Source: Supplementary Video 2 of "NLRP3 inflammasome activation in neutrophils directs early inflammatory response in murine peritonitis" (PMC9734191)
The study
The authors inject thioglycollate broth into the peritoneal cavity of normal (Nlrp3+/+) and Nlrp3-knockout (Nlrp3-/-) mice to cause acute peritonitis, and test what the inflammasome protein NLRP3 does in the early inflammatory response, in leukocytes and in the vessel wall.

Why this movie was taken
It is one of two example intravital recordings of mesenteric venules. The caption does not give genotype or treatment; from the file order it is probably the Nlrp3-/- mouse after thioglycollate, with Video 1 the Nlrp3+/+ mouse, but this is unsure. The mouse is anaesthetised and the mesentery gently drawn out through an abdominal incision. Circulating leukocytes are labelled with Rhodamine 6G (bright in this greyscale fluorescence image). Single panel, 32x objective. The printed clock runs from 6:04:45 to 6:04:55 PM, about 10 s. No scale bar; the venules chosen were 150 ± 50 µm.

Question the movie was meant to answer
How many labelled leukocytes roll along the venule wall, how fast do they move, and does either measure depend on NLRP3?

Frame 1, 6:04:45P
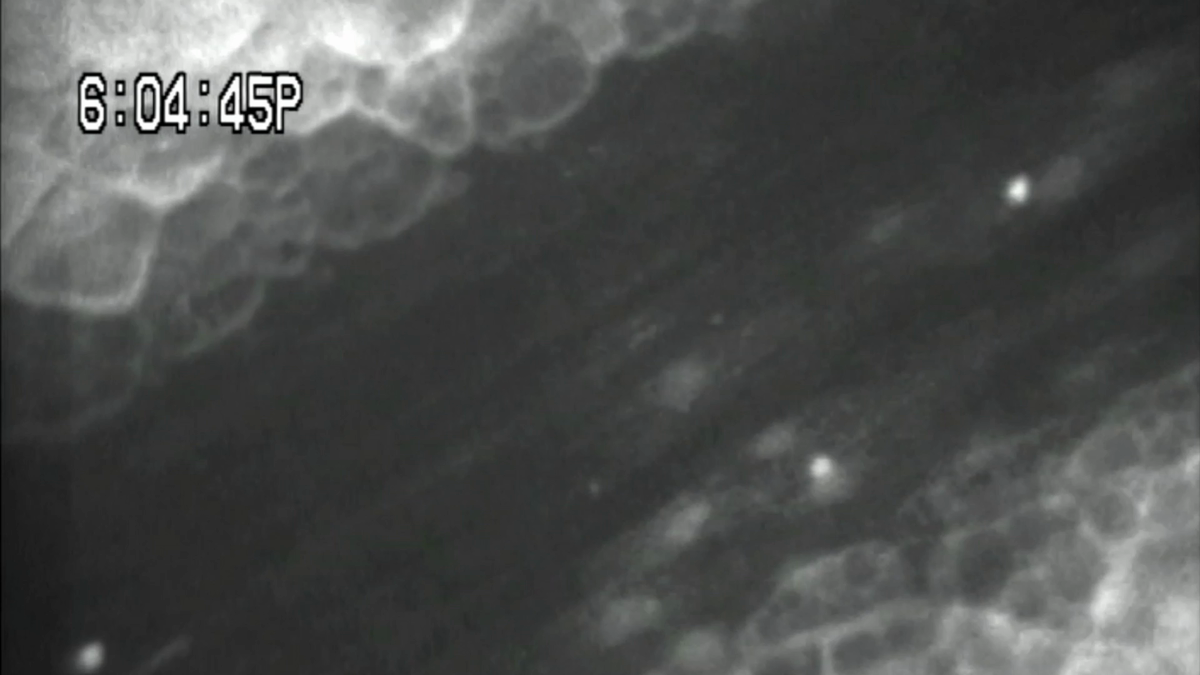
This mesenteric venule carries blood between two banks of fat cells, whose thin cytoplasm takes up dye as bright rims around unstained lipid droplets. Rhodamine 6G collects in mitochondria, so leukocytes shine, while red cells, which lack mitochondria, leave the flowing blood dark.

In inflamed venules generally, activated endothelium displays P- and E-selectin. These bind leukocyte ligands such as PSGL-1 in brief, force-bearing bonds, so a cell pushed by flow rolls far more slowly than the blood. Chemokines can then activate integrins, which arrest the cell before it crosses the wall. NLRP3 could feed into this by driving caspase-1 to mature IL-1β, a cytokine that activates endothelium. Counting rollers and timing them tests whether losing NLRP3 changes this early capture step.

At this moment few leukocytes are clearly labelled: three compact, bright cells lie well apart, with no crowded lining of attached cells. Fainter, broader patches, mostly toward one side of the vessel, may be leukocytes out of focus or dye-loaded cells of the wall itself. A short streak along the vessel axis is probably a faster cell smeared by flow. One frame cannot separate rolling from firm adhesion; displacement over the next seconds will.

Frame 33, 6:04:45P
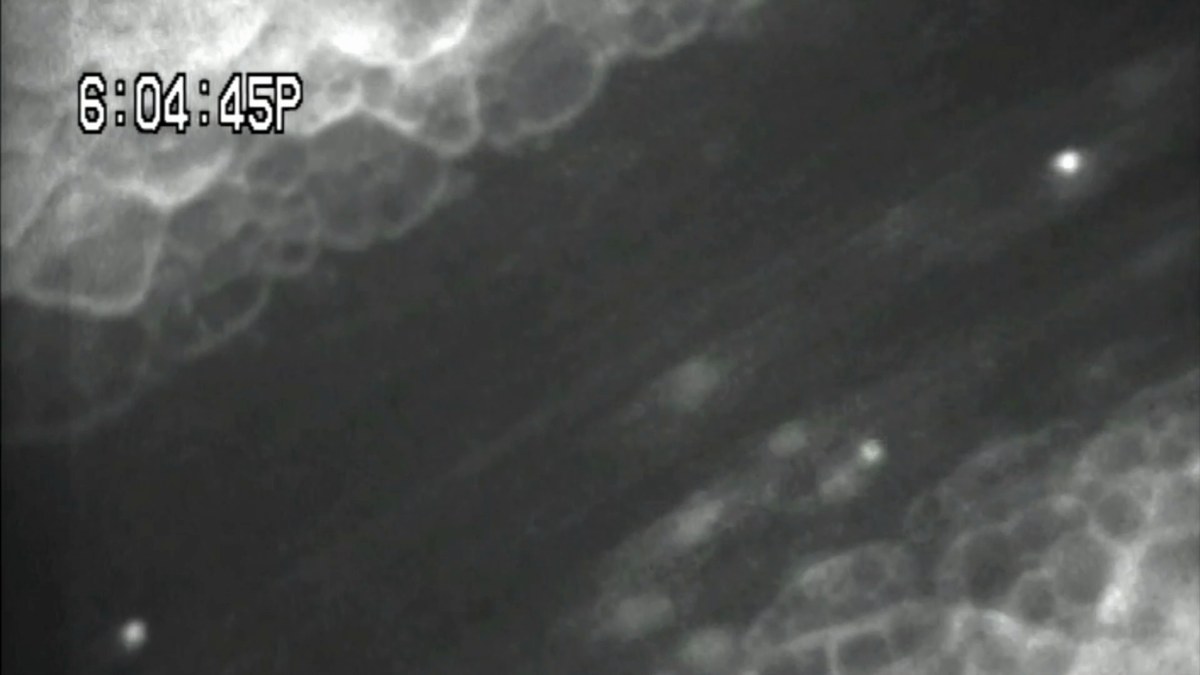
The three labelled leukocytes are rolling. Each travels downstream by roughly two cell diameters in about half a second, while the fat cells shift only slightly with the tissue. Their similar speeds suggest comparable drag and bond turnover: selectin bonds probably form at the leading edge and break at the trailing edge, so flow carries the cells forward without integrins arresting them. Brief axial streaks of much faster cells pass in the bloodstream, showing how strongly the wall brakes the rollers. The rollers advance in surges and nearly in step, so pulsing flow is likelier than chance bond lifetimes in each cell.

The broad patches keep their places relative to the tissue, and one is uncovered as a roller moves past it. They are therefore not rolling, and may be dye-loaded wall or perivascular cells, or leukocytes that have stopped or already crossed. None of the three bright cells arrests here.

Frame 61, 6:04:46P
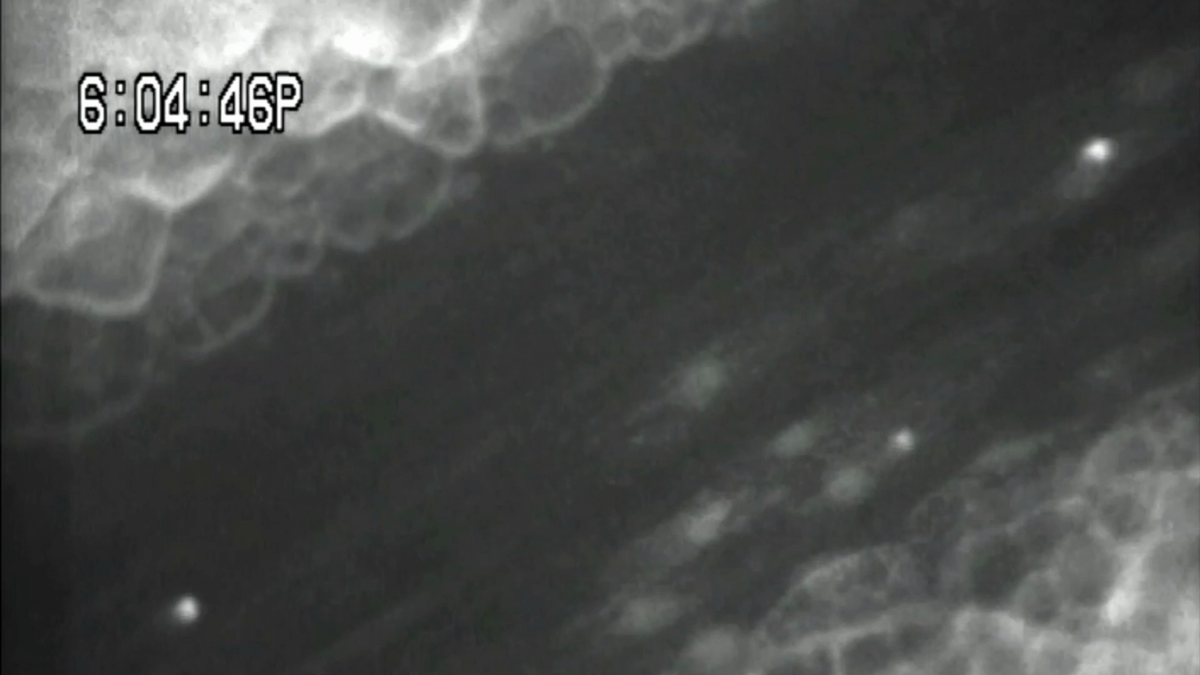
All three leukocytes keep rolling, but they no longer match. Allowing for the slight drift of the fat tissue, the upstream roller advances about two cell diameters while the other two advance about one. This weakens the earlier idea that they move nearly in step: shared flow sets a common pulse, but each cell's own grip now appears to set its pace. The slower pair may hold more selectin bonds at once, through denser PSGL-1 or a stretch of endothelium richer in selectin. Lower local shear, or a different distance from the wall's centreline, would also slow them.

Both slower cells pull clear of faint, broad patches that travel only with the tissue. Those patches are therefore separate, stationary cells, not tails of the rollers; whether they are leukocytes or wall cells is still open. Rolling alone is visible here: no cell arrests, and no new bright roller appears.

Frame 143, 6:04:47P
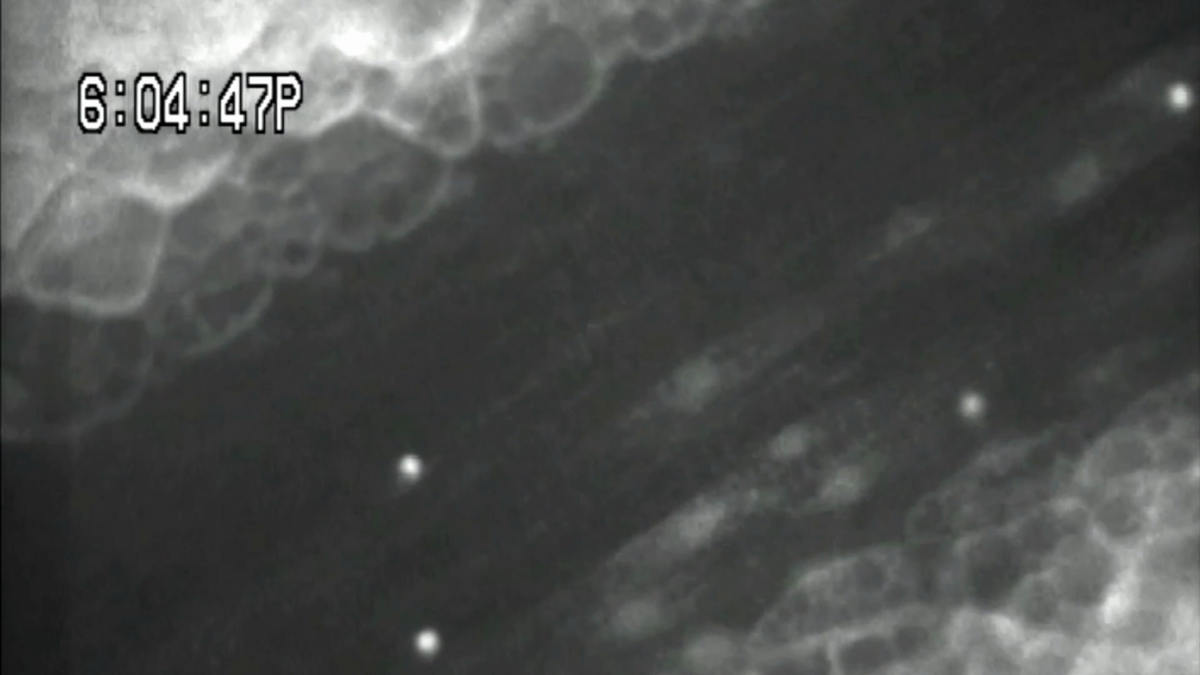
The upstream leukocyte is now held more weakly by the wall than its neighbours. It travels about ten cell diameters in 1.4 seconds, while the two cells downstream cover three to four. It creeps at first, then makes two surges, the second much the longer, and slows again. The others speed up at the same two moments, about half a second apart, but reach less than half its speed. A shared pulse, probably in blood flow, therefore helps set when cells advance; each cell's hold or local flow sets how far. Probably this cell's few selectin bonds broke faster than new ones formed under the extra drag, and it skipped along or just off the endothelium before bonds took hold again; a lane of higher shear or sparser selectin would look similar.

A fourth leukocyte rolls into view upstream and moves about as slowly as the downstream pair. Delivery is therefore continuing, but these cells remain too widely spaced for crowding to explain their differences in speed. The broad patches still move only with the tissue, and the leading roller has left one well behind. All four bright cells keep moving, with no arrest.

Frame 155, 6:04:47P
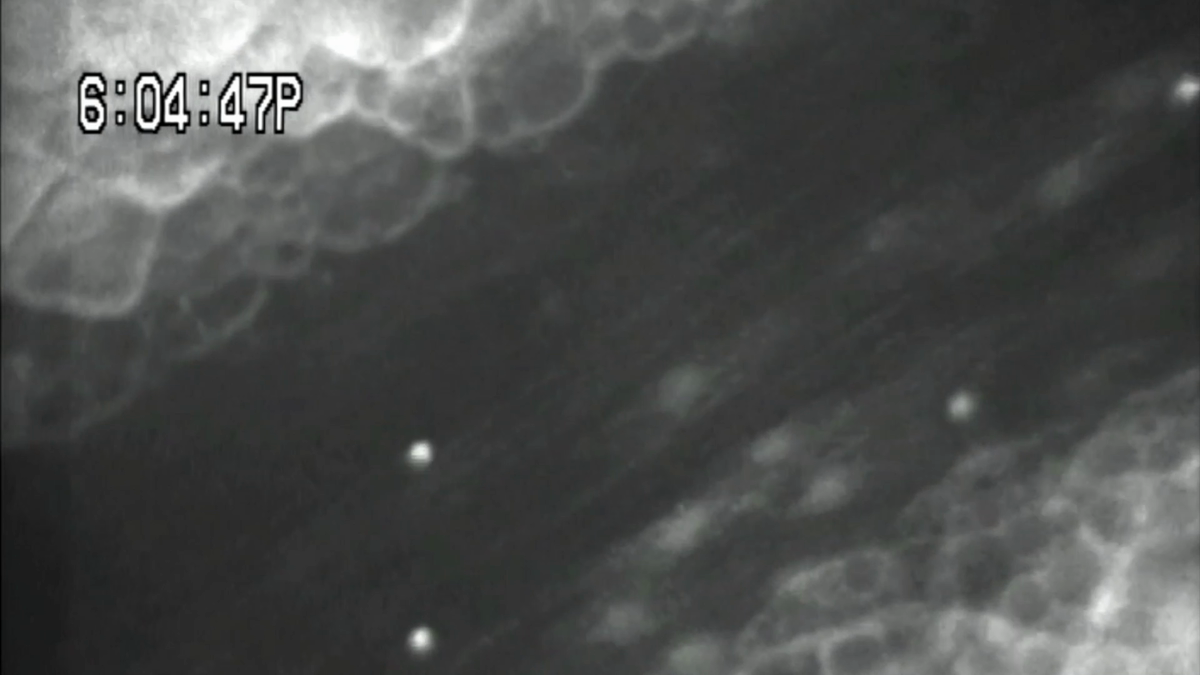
The wall now holds two of the four leukocytes almost still while the other two roll on. The fat cells and broad patches drift back upstream, so the roller nearest the fat only appears to slip backward; measured against the tissue, it barely moves. The upstream cell nearer the same bank advances less than half a cell diameter. Meanwhile the leading cell and the upstream cell nearer the vessel's middle, probably the one that surged earlier, each cover about one diameter.

Flow is therefore still pushing cells along, and a general slowdown cannot explain the near-stops. Probably the slow cells briefly hold enough selectin bonds at once to balance drag, while the fast skipper has been recaptured into ordinary rolling; weaker local flow near that bank could also contribute. Integrin arrest is possible but unproven: firm adhesion is usually scored only after about 30 seconds of immobility, and this pause lasts under a second.

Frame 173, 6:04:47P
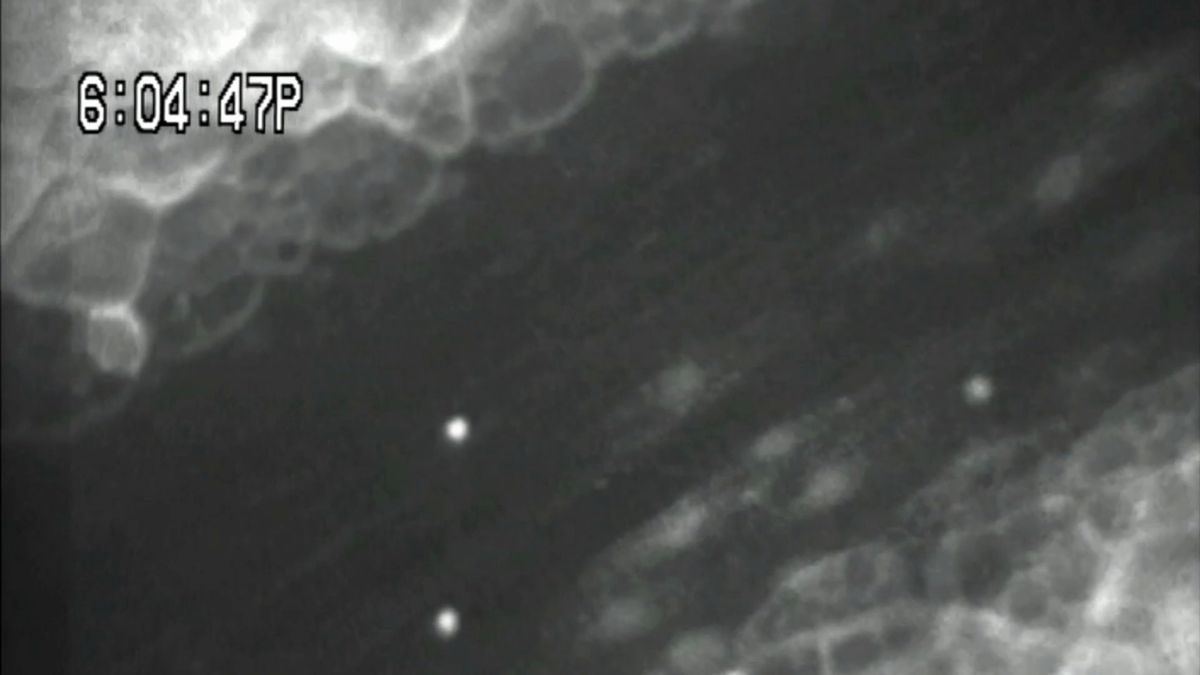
The two leukocytes that had nearly stopped are rolling again, so their pause was brief braking rather than lasting arrest. Against the tissue, the one nearest the fat advances a little under one cell diameter and the upstream one near that bank just over one, while the former skipper covers about one and a half. The fourth leukocyte, in the lead, leaves the field downstream. Probably enough selectin bonds broke to free the slow cells while others kept them on the wall.

The three remaining cells surge together early, then all creep. Pulsing flow probably sets this shared rhythm, and each cell's grip or local shear scales its step.

In the opposite fat bank, a granular glow spreads in from upstream and gathers within a third of a second into a rounded profile beneath a large adipocyte, while neighbouring rims stay sharp. A leukocyte moving behind the fat, in the covered margin of the venule or a fat capillary, would look like this: adipocytes can act as small lenses (PMC9188595), so its outline would take the shape of the fat over it. It is not evidence of a leukocyte stopping or crossing.

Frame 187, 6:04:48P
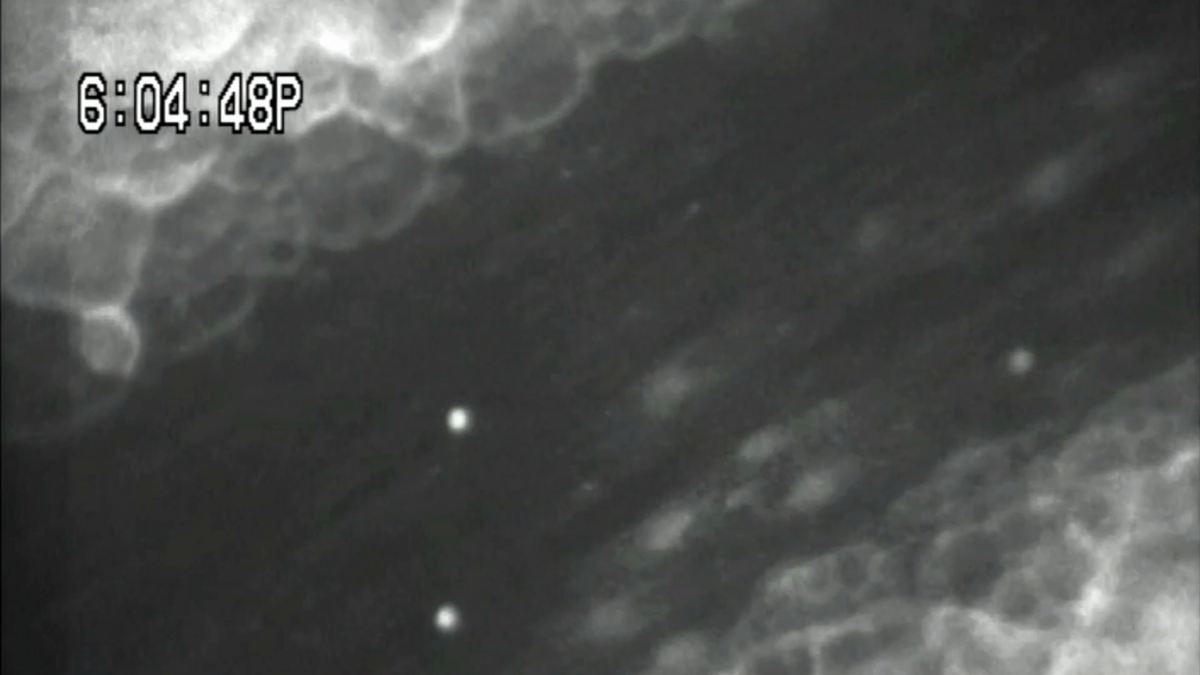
The leukocyte nearest the fat now partly loses its hold on the wall. It stays almost still at first, then lurches downstream and settles back to a creep, covering a little over two cell diameters relative to the tissue. The two upstream cells also step forward mid-interval but gain only about half a diameter each, partly masked by the tissue drifting back upstream. A shared flow pulse may prompt these steps, while each cell's momentary grip sets how far.

Roles have reversed: this cell had nearly stopped moments ago, and the former skipper is now one of the slow pair. That weakens fixed explanations such as permanently slower flow beside this bank or denser PSGL-1 on one cell. Chance turnover of a few selectin bonds fits better, though patchy selectin along the endothelium could also do it. The lurching cell is still near the wall, no cell shows lasting arrest, and no new bright roller arrives. The rounded profile in the opposite fat bank holds its place through this quarter-second, so a leukocyte behind the fat, if that is what it is, has been braked too.

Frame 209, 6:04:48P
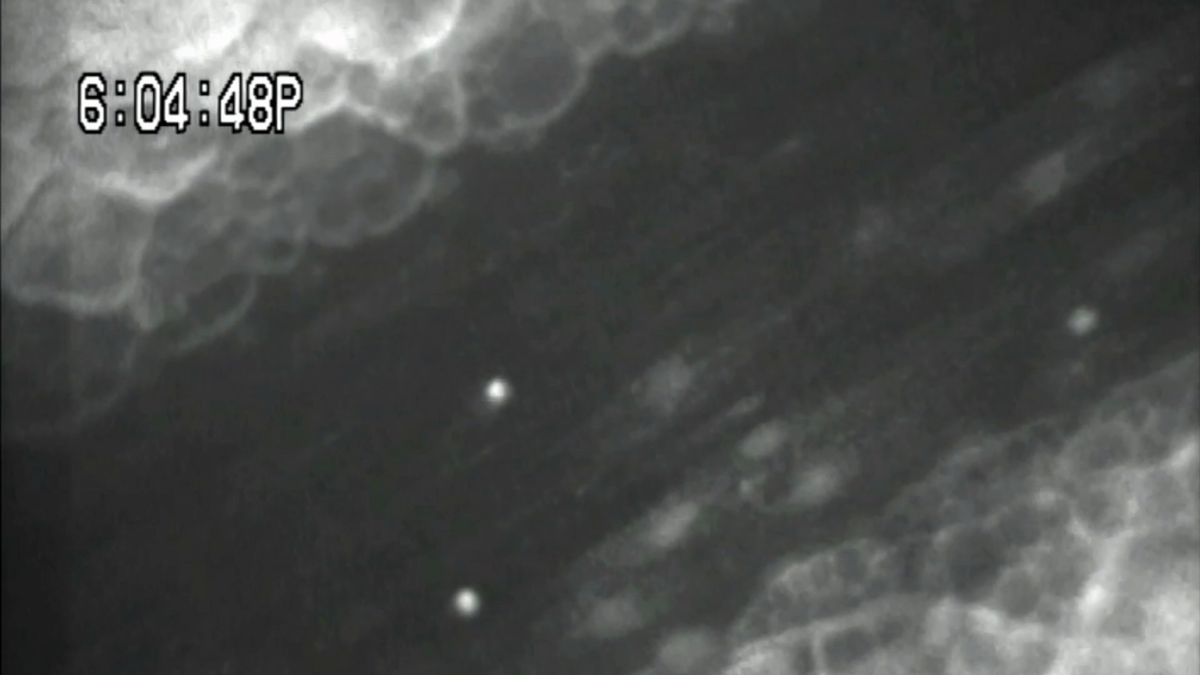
All three leukocytes keep rolling, and the one nearest the fat is still the most loosely held. Against nearly stationary tissue, it covers about three cell diameters, the former skipper two, and the upstream cell near that bank one. The fast cell now advances fairly continuously instead of lurching and creeping, while the slowest pauses briefly as the others move. Shared pulsing is therefore less obvious here, and local grip or shear matters more. The leader probably carries fewer simultaneous selectin bonds, but they still hold it far below free-stream speed. Its sustained run also fits a stretch of sparser selectin or higher shear, so chance bond turnover is not the only explanation. No cell arrests, and no new bright roller enters.

In the opposite fat bank, the rounded profile narrows toward its downstream side, fades, and a faint glow appears just downstream beside the next fat cell, while neighbouring rims stay sharp. This onward step supports a leukocyte moving behind the fat, its image broken up and passed from one droplet to the next; a fat cell merely drifting through focus would not move along the vessel.

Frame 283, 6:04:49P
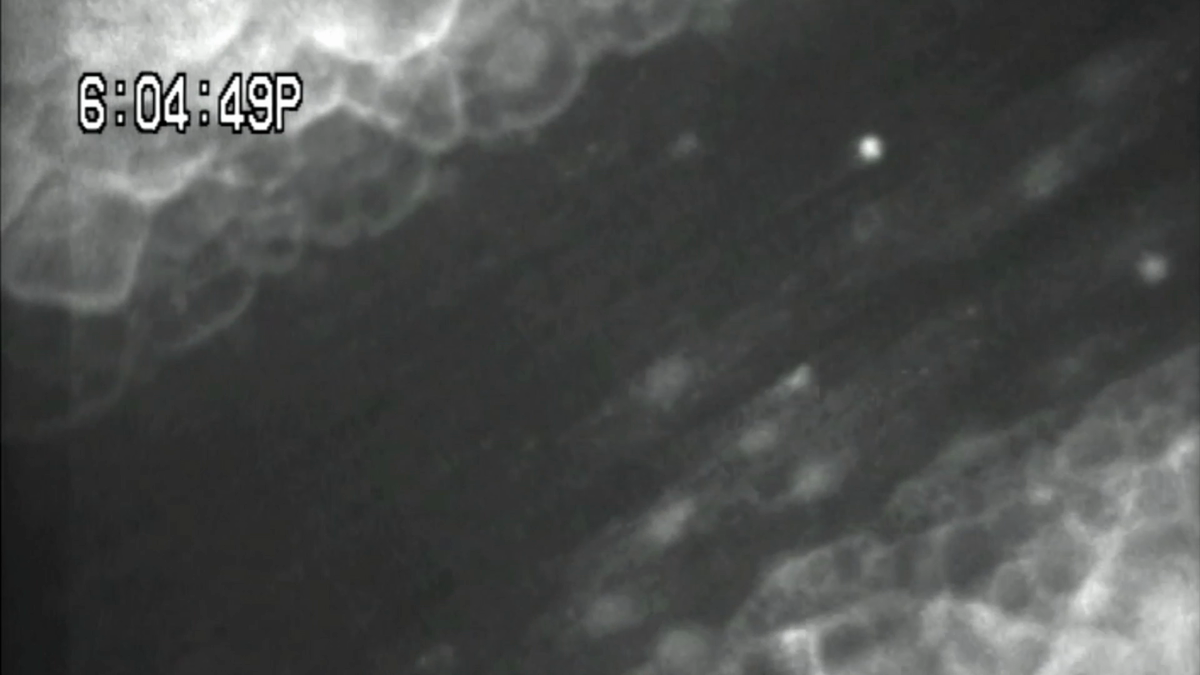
The wall loses its hold on two leukocytes in turn. The former skipper breaks away first: it advances in several smeared bursts, regaining a compact shape between them, and nearly stops after about 18 cell diameters. The upstream cell near the other bank creeps for most of the interval, then covers about 14 diameters in two bursts, with roughly a quarter of a second of ordinary rolling between them, and ends dimmer and smeared, still moving. The leading cell rolls only three to four diameters. Separate start times over nearly still tissue argue against one shared flow pulse as the cause. Probably each cell's last few selectin bonds broke before new ones formed, and drag carried it along or just off the wall at close to the speed of unbound cells there. The compact intervals suggest that both cells were briefly recaptured. None arrests.

In the opposite fat bank, the glow moves on downstream, breaking into clusters of small bright spots over fat cells with many droplets and becoming a soft disc behind a large one. Adipocyte rims stay sharp throughout. Lipid droplets imaging a leukocyte that passes behind them would do this. Whether it lies in a fat capillary or in the covered edge of the venule is not shown.

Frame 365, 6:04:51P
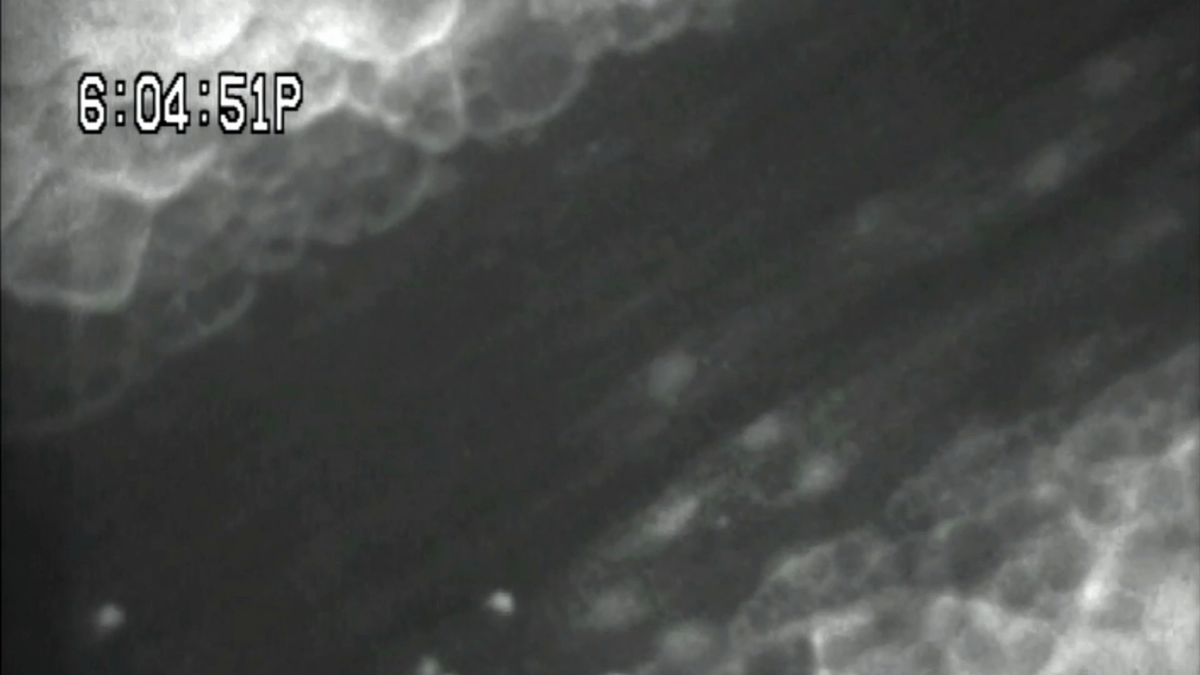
The wall recaptures the leukocyte that had just torn loose near the fat bank. It first covers roughly ten more cell diameters, then becomes compact and bright and rolls one to two diameters at a time, nearly pausing before it leaves the field. New selectin bonds probably formed while it was still close to the endothelium, though its exact gap from the wall cannot be seen. The former skipper, paused at first, runs on about four diameters and then slows progressively before leaving. The leading roller exits too.

Three new rollers enter upstream, well separated, so delivery roughly replaces loss: leukocytes are passing through, not accumulating. One barely moves at first, then speeds up; another slows after entering, which again points to grip or shear changing cell by cell.

In the opposite fat bank the travelling glow continues downstream and fills a gap between two fat cells, taking their outlines, as expected for a leukocyte seen through fat.

With all the earlier rollers gone, the broad patches remain in place, confirming they are separate stationary structures, though not their identity. No bright cell shows lasting arrest.

